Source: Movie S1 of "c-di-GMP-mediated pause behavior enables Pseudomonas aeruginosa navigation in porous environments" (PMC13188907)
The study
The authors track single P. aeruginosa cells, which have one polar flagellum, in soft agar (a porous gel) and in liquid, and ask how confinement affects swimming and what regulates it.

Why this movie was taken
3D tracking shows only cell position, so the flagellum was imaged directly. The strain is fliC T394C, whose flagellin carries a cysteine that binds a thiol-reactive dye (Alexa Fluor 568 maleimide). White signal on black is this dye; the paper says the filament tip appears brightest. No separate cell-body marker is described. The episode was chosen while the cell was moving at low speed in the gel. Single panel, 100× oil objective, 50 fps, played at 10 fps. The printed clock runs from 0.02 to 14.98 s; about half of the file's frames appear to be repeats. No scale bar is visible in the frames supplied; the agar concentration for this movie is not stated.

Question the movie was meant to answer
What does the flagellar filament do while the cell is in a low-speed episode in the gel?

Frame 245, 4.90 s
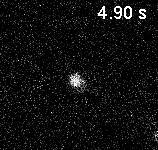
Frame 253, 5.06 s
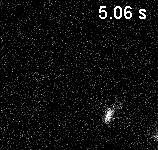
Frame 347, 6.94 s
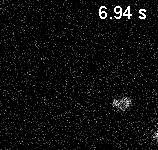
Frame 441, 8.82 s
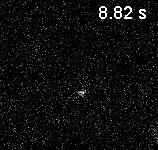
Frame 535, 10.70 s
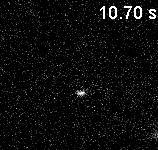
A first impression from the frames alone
All three bunched states end through a compact intermediate near the gathering site. Frames: the flagellin is broad and lobed at almost the same place three times (3.66–4.06, 5.70–7.66 and about 14.0–14.1 s), with very different lifetimes. Each time it becomes compact close by before the tip appears elsewhere: 4.10–4.50 s before the outward jump at 4.58 s, 8.02–8.18 s (after a frozen two-lobed pose from 7.70 s) before the jump at 8.26 s, and an elongated then compact patch from 14.14 s. The summary treated the freeze-then-release as one event, but the order bunch, compact, exit occurs three times. Inference: release may be a staged process, for example motor slowing or switching, then unwinding into an end-on or straightened filament, then elastic release. An ordered exit fits unwrapping better than random flexing, though three events in one cell are few and the first compact phase relapsed to lobed at 4.18 s.

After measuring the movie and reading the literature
Bunched flagellum turns compact before swinging away
In one trapped bacterium, the single flagellum twice (of four bunched visits to one spot) bunched near the cell body, tightened into a compact spot about a micrometre away and then swung to another place, but this is too few events to show that release follows a fixed order.

The tests that would decide the mechanism cannot be run: there is no body dye, rotation is unresolved, focus is uncontrolled, and there is one cell and one movie. The time-order tests that could be run disagree.

The cell has one polar flagellum, brightest at its tip, and is trapped in gel. The reader claimed that all three bunched states end through a compact intermediate. There are four bunched visits, not three, and the full order is clear in two of them.

In those two, the dye is broad and lobed at 3.66-4.02 s and 5.9-7.66 s, then more concentrated: the central share rises from 0.30 to 0.47 and from 0.34 to 0.48. In the second, the area becomes clearly small only at 8.18-8.22 s, just before the jump; at 8.06-8.14 s it is still 95-104 px. The spot lies 0.7-1.6 um from the bunch. The freeze at 7.70-7.94 s is real but precedes one exit. The third event has two dim bunched frames, may be defocus, and has no departure at 14.46 s. The missed visit at 0.14 s compacts but lingers nearby until about 1.9 s and ends no more compact than its average.

About half of near-site frames are compact. Compact frames precede the long bunch, and the first compact phase relapsed. Threshold scoring gives no significant order (P=0.17-0.27). A threshold-free test gives P about 0.02, but one visit of four opposes it and drift could cause it. Jumps from other sites also begin from compact spots, so a compact state before a jump is not specific to leaving a bunch.

Fig 2, cut from this movie, draws the body under the bunch and shows spot, same-side streak and opposite-side tip at 8.22, 8.24 and 8.26 s. That fits a filament extending before a rapid stroke. The authors describe pore entrapment and swinging and do not mention wrapping here. How the ellipses were placed is not stated in the text read.

P. aeruginosa wrapping is known in liquid. The nearest opened paper shows P. putida unwrapping by reversal, loop growth and a whip-like stroke. What remains new is a possible instance in gel: two events in one cell. Broad-then-compact-then-gone is seen; wrapping, unwinding, motor slowing or switching, and elastic release are untested. Many pauses filmed faster with a membrane dye would be needed.

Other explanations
1. No special order; compact is the common image of the filament (about 35%). For: with states scored by threshold, 3 of 4 visits end compact, circular-shift P=0.27 (last 2 frames) and 0.17 (last 3); state calls flip with threshold. Compact also precedes the long bunch. Against: a threshold-free version (dye concentration in the last 2-7 frames against the visit mean) gives combined P=0.015-0.025. But per visit only one reaches P=0.02 (the 5.06-8.22 s visit, last 2-3 frames), the others are 0.06-0.33, and the 0.14 s visit goes the other way (excess about -0.03, P=0.70-0.77). Slow drift within a visit can also give this, and four window lengths were tried.

2. Focus change with the filament still coiled (about 20%). For: round broad spots elsewhere look defocused (4.90-4.98 s), and event 3 brightens from 11.0k to 17.5k then falls to 9.9k. Against: in events 1 and 2 the spot also moves 0.7-1.0 um and two lobes become one.

3. Passive flexing or pore entrapment, the authors' caption (about 35% for the compact dwell itself). For: stable compact spots also occur away from the site (0.5-1.4, 9-10.7 s), and jumps from other sites, with no lobed bunch before them, also start compact: in the list of 16 jumps over 20 px, concentration before the jump is 0.40-0.66 wherever it starts. So a compact state before a jump is not specific to release from bunching. Against: it does not explain dye gathering over the body.

4. Bleaching, saturation or repeated frames as sole cause (<5%): ratios are within-event; saturation 0.04 bunched, 0.12-0.14 compact.

The rivals overlap, so likelihoods do not sum to one.

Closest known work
Nearest opened: PMC5711944. P. putida wrapped-to-push transition starts with a change in rotation direction, a loop grows near the hook, then the bundle stretches out in a rapid whip-like stroke; also seen in stuck cells. Same: staged release ending in a stroke. Differs: tuft of flagella, liquid or coverslip, no compact patch. Left as new: only a possible instance in a gel-trapped, singly flagellated P. aeruginosa, 2 clear events in 1 cell.
PMC13584743 (opened): the same group's review; P. aeruginosa wrap state between pull and push in liquid, attributed to hook buckling.
PMC12820085 (opened): Caballeronia wraps and unwraps in 1-um passages with motor reversal.
PMC7332011 (opened): Campylobacter filament unfurls on reversal.
PMC6299084 (opened): Shewanella screw motility in obstructed media.
PMC9765564 (opened): P. putida wrapped mode including semisolid agar.
PMC13627651 (opened): model of P. aeruginosa wrap mode.
Not open, so not read: Tian et al. 2022 (PMC9168846) and Kuhn et al. 2017 (PMC5474801), probably the nearest primary papers.

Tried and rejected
- Repeated or spliced frames: none in the kept set.
- Bleaching: patch flux falls about threefold over the movie, but within-event ratios survive.
- Threshold state scoring: sensitive to cut-offs, ordering not significant.
- Threshold-free exit test: combined P about 0.02, but inconsistent among visits and open to drift, so not taken as proof.
- Entry against exit as a time arrow: 3 of 4 visits enter broader than their mean, but the 5.06 s visit enters compact; too few.
- Freeze as a general step: 1 of 4 exits.
- Flux as proof that the compact state holds the whole filament: withdrawn, because flux is still high in the first frame after the jump.
- Correlation values for the left-site spot are invalid (outside the window) and were not used.

